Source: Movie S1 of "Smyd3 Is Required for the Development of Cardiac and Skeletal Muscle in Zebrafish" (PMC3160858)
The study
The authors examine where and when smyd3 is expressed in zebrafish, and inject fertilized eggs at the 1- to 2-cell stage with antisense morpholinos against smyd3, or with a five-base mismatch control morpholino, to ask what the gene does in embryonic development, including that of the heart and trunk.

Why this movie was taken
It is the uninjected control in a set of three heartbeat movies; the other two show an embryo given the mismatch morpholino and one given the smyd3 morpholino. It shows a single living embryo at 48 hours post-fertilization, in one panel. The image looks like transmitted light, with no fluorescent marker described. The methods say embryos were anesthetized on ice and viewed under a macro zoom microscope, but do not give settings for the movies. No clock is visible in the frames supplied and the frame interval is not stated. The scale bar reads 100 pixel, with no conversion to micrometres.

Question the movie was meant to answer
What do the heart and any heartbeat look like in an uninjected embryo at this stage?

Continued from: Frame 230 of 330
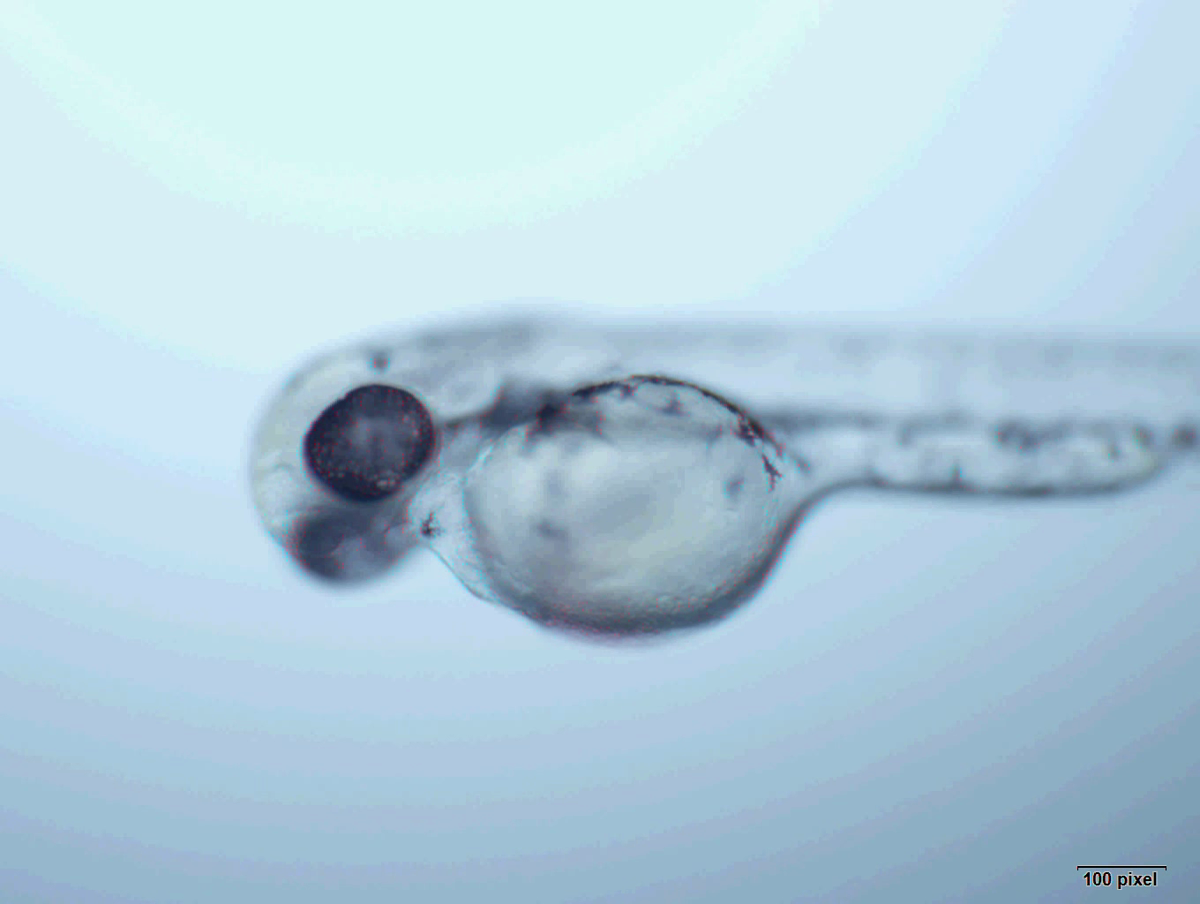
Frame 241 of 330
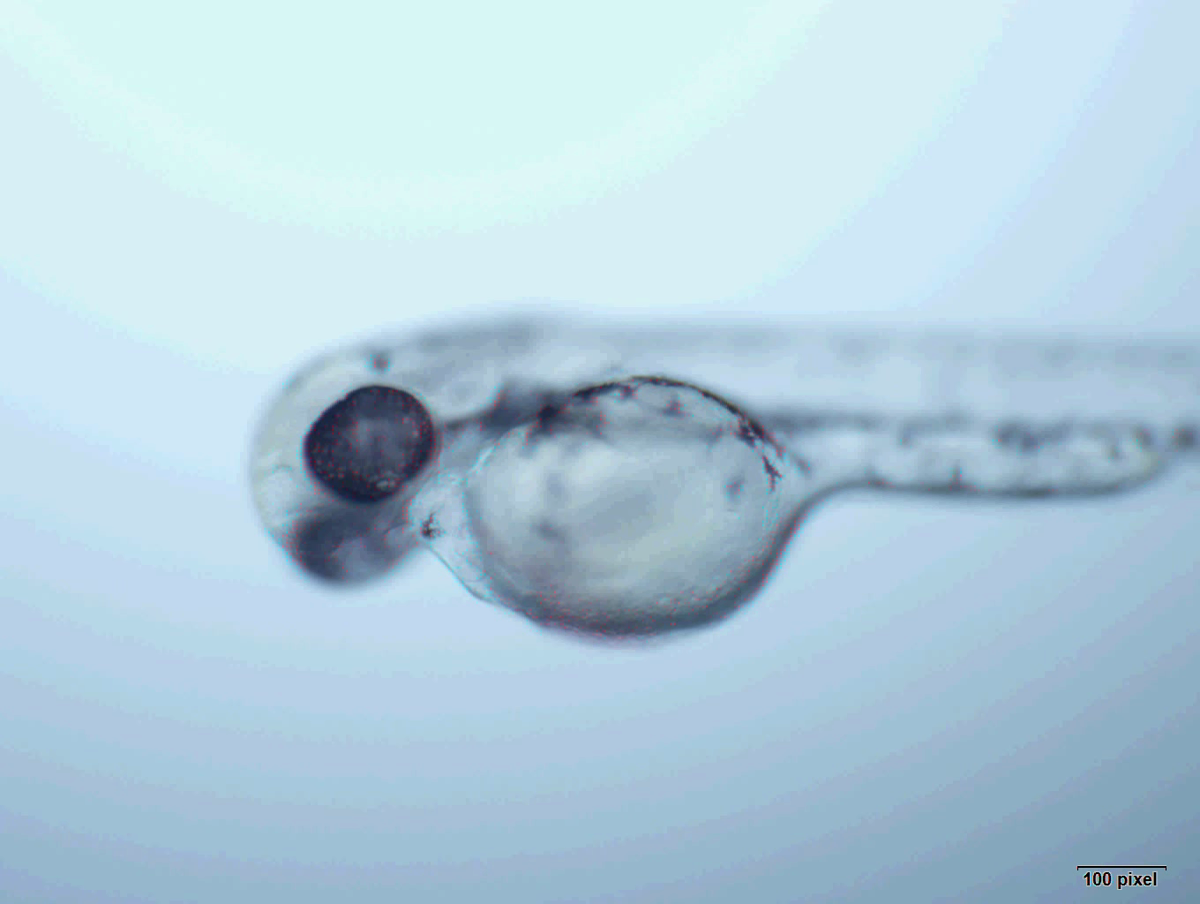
The heart beats once more at about frame 232, 18 frames after the last. The ventricular curve of the preceding frames gives way to a darkened chamber at 232 to 234. The atrium has refilled by about 236, the ventricle pales from about 239, and the curve is back at frame 241.

The whole cycle is thus visible in ten frames: a brief atrial squeeze, a filled ventricle, slower ventricular emptying during atrial refilling, and a short rest. The spacing of beats varies by only about one frame, which is close to the limit set by the frames themselves, so the rhythm is regular.

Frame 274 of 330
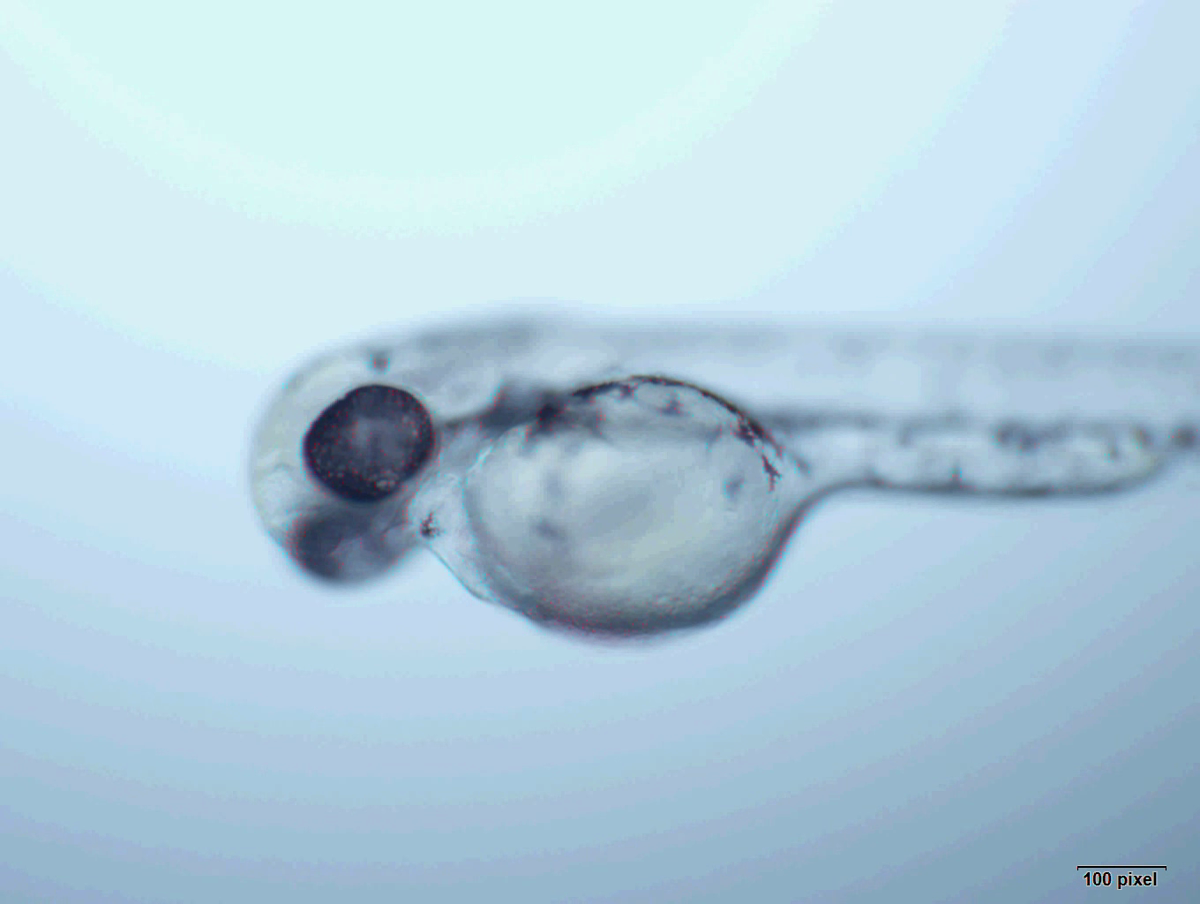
The heart makes two more beats, with atrial squeezes at about frames 248 and 266, again 18 frames apart. At frames 246 and 247 the emptied ventricle shows its curved wall, and at 249 and 252 it is dark and speckled. At frame 264 the curve is present once more, and by 267 the chamber has filled. The ventricle pales about eight frames after each squeeze.

The exchange between the chambers repeats faithfully, with no missed beat and no atrial squeeze without a filling of the ventricle. Blood therefore crosses the atrioventricular canal at every beat seen here. Whether any leaks back cannot be judged, because the canal itself is not resolved.

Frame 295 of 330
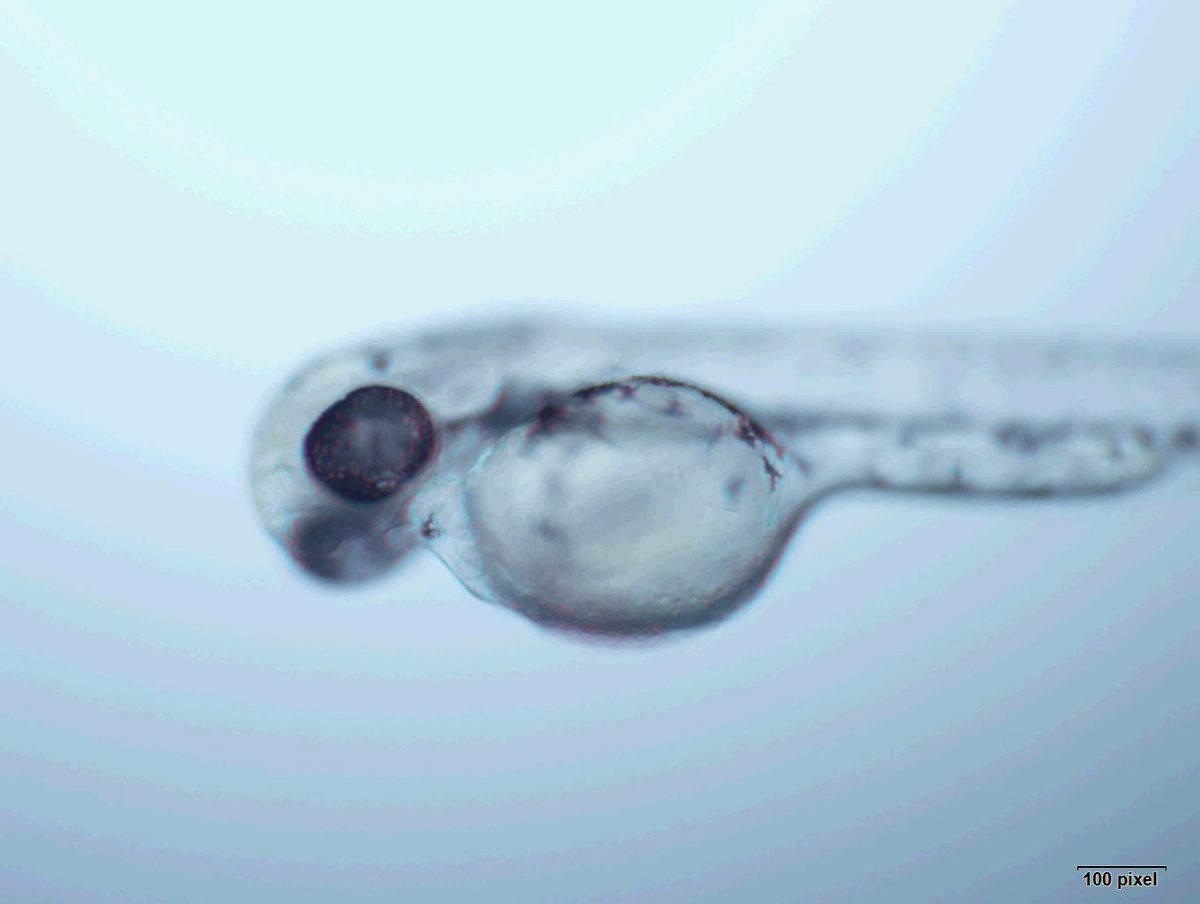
The heart beats at about frame 284, 18 frames after the previous squeeze. At frame 282 the emptied ventricle still shows its wall as a curve inside the pericardial wall. By 285 the curve is lost and dark speckles lie low in the chamber beside the yolk. The atrium has refilled by about 287 and the ventricle pales at about 292.

The rate can be expressed only in frames, because the recording speed is unknown. If the file plays at 30 frames a second, about 17 frames per beat would be close to 104 beats a minute. One study measured 137 ± 8 in unanaesthetized embryos of this age [PMC13262856]. Chilling would slow the pacemaker and could account for such a difference, but so could a different frame rate.

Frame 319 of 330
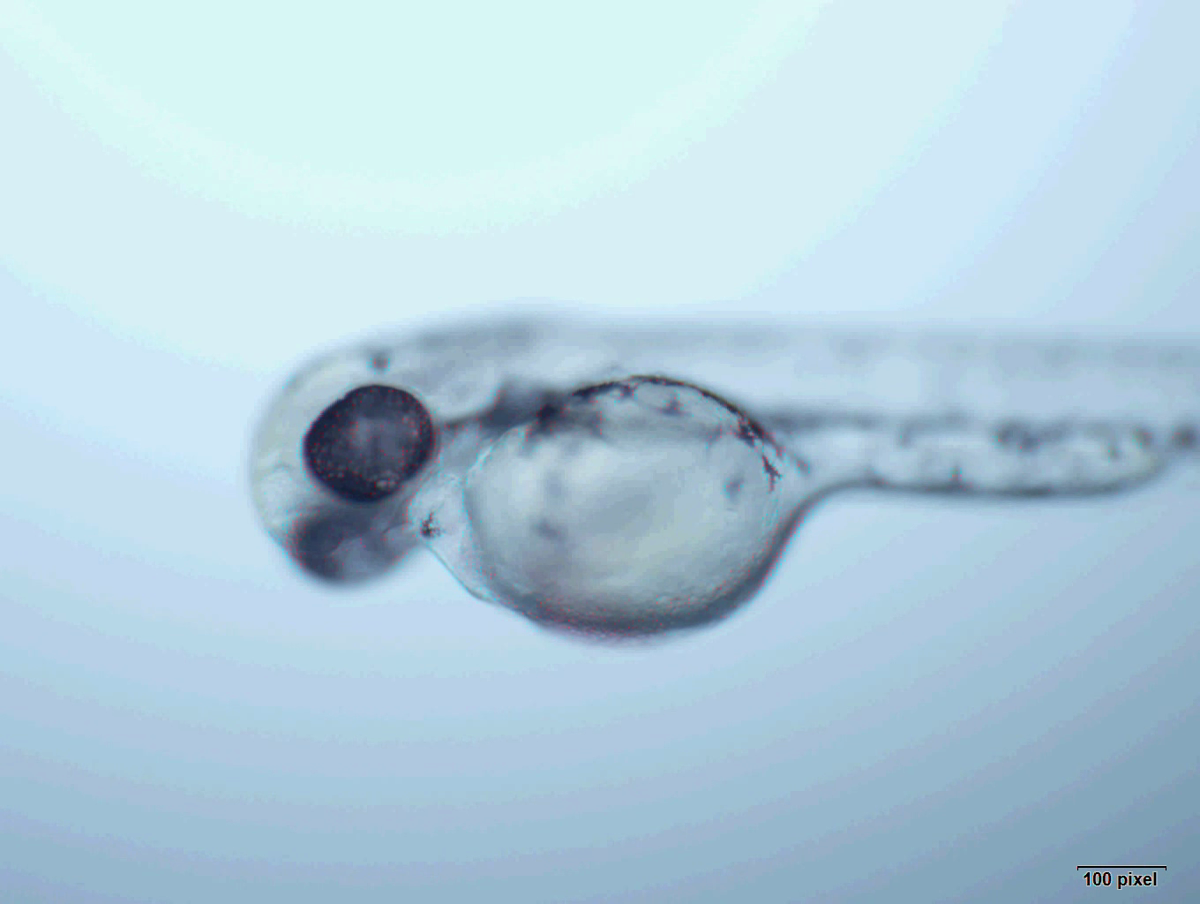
The heart beats twice in this interval, with atrial squeezes at about frames 301 and 317. The first fills the ventricle at 301 to 306. The emptied chamber then shows its curved wall near the lower pericardial wall at 312 to 316, and by 318 to 319 the curve has gone and the wedge looks smoother because blood has filled the chamber again. The curve is therefore the ventricular wall moving in and out, and its loss marks filling.

As a baseline for the injected embryos, this control now gives function as well as form: two chambers that alternate in order at a steady rhythm, in an embryo with a straight trunk, a pigmented eye and a pericardium without obvious swelling.

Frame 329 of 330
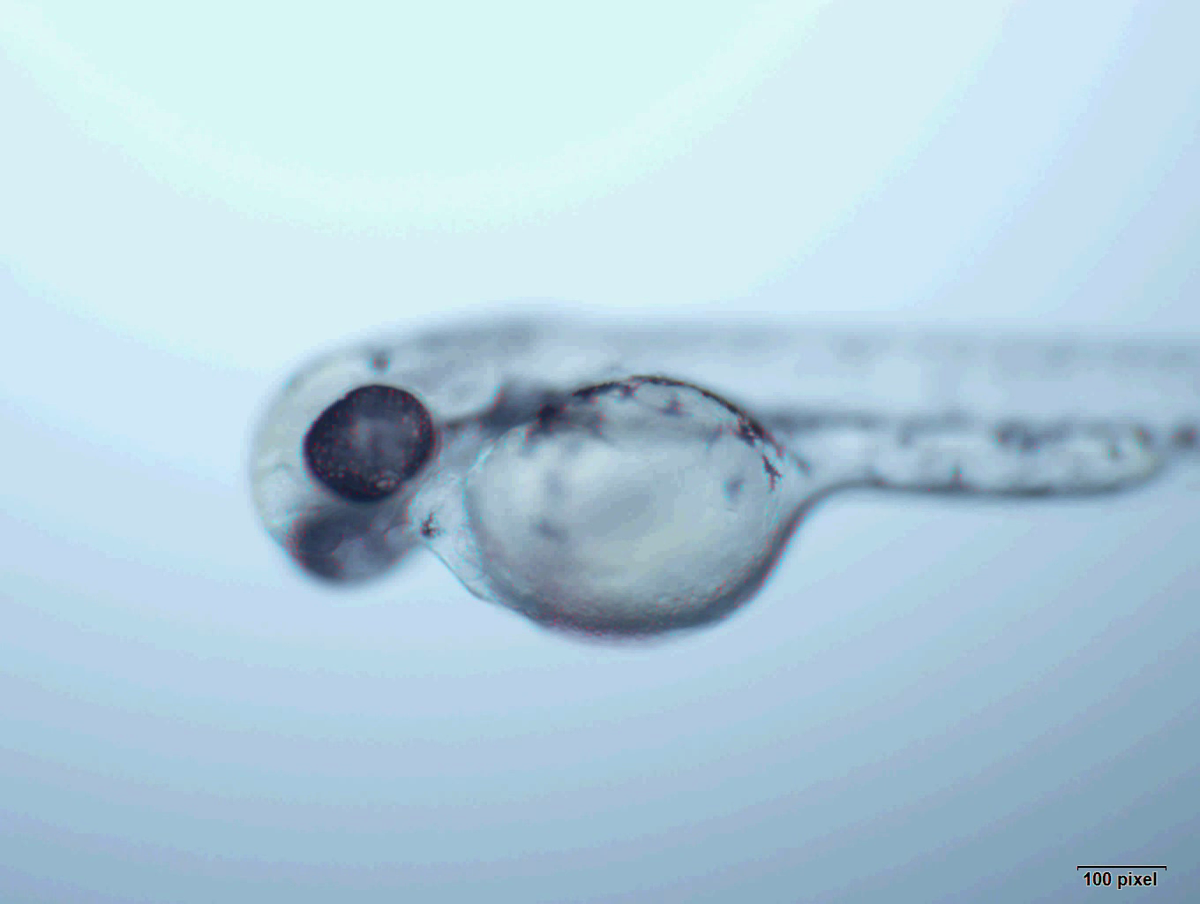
The heart completes its last visible cycle over these ten frames. The atrium over the yolk darkens again by about frame 323 as blood returns, and the ventricle pales at about 325. By frame 329 the ventricular wall is back as a curve inside the pericardial wall, as after every earlier beat. The embryo otherwise stays at rest.

By the end, this control has made 19 beats at about 17 frames each, without a pause or a dropped beat. It supplies a reference for rhythm, for the order of atrium and ventricle, and for anatomy. The strength of each beat is less secure, because the chamber outlines are too faint to give volumes, and a rate per minute would need the frame interval.

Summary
The zebrafish heart at 48 hours, as known from other work, is a looped two-chambered pump. Pacemaker cells at its inflow end start each beat, the atrium fills from veins crossing the yolk, and the ventricle drives blood toward the gill arches. In this uninjected embryo the heart lies in the clear wedge between head and yolk and beats throughout, 19 times between frames 5 and 317. In each cycle the tissue over the front of the yolk, probably the atrium, pales abruptly and stays pale for four to five frames. The chamber under the pericardial wall, probably the ventricle, darkens with red cells at the same moment, stays dark for about eight frames, then pales. Its wall then shows as a thin curve set in from the pericardial wall until the next beat. A speckled stream on the lower front of the yolk, probably venous blood, stirs while the atrium refills. The embryo stays at rest, with a straight trunk, heavily pigmented retina, full yolk and a pericardium close to the yolk.

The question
The movie answers it for rhythm and order, and in part for form. The uninjected heart beats regularly, about every 17 frames (17.2 ± 1.0), with no pause or missed beat, and atrial emptying is matched by ventricular filling each time. Single beats are clear at frames 141 to 146, 194 to 199 and 230 to 241. The frame interval is unknown, and every third frame of the file repeats the one before. At 30 file frames a second the rate would be about 104 a minute, but that speed is a guess. Chamber volumes and strength of contraction cannot be read, and the chambers are named from position and timing, not from a marker. The other two movies of the set, whose files repeat frames in the same way, give a beat about every 16.5 frames in the mismatch embryo and about every 27 in the smyd3 morphant. If all three share one frame rate, the control rhythm here matches the mismatch embryo and the morphant is slower, but each is a single embryo.

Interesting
First, venous return seems to come in pulses: the speckle on the lower front of the yolk stirs in the first half of each cycle and moves toward the heart, while the back of the yolk does not. Relaxation of the atrium may draw blood in, or the arterial pulse may reach the veins. I am fairly confident of the pulsing, less of its cause. Following labelled red cells at high speed, together with the atrial wall, would separate these.

Second, a blurred, pigmented shape below the sharp eye is probably the other eye, so the head is likely rolled and the heart seen obliquely. This may be why the ventricle has a clear outline and the atrium does not. I am fairly sure of the eye, less of the effect. Imaging a myl7:GFP embryo from the side and from below would test it.

Third, a single melanophore sits at the jaw end of the pericardial wedge, apart from those over the yolk. It may be a neural crest cell that migrated along a ventral route. Its presence is clear, but its route is a guess. Time-lapse of labelled crest cells would show the route, and comparing many siblings would show whether its position is typical.

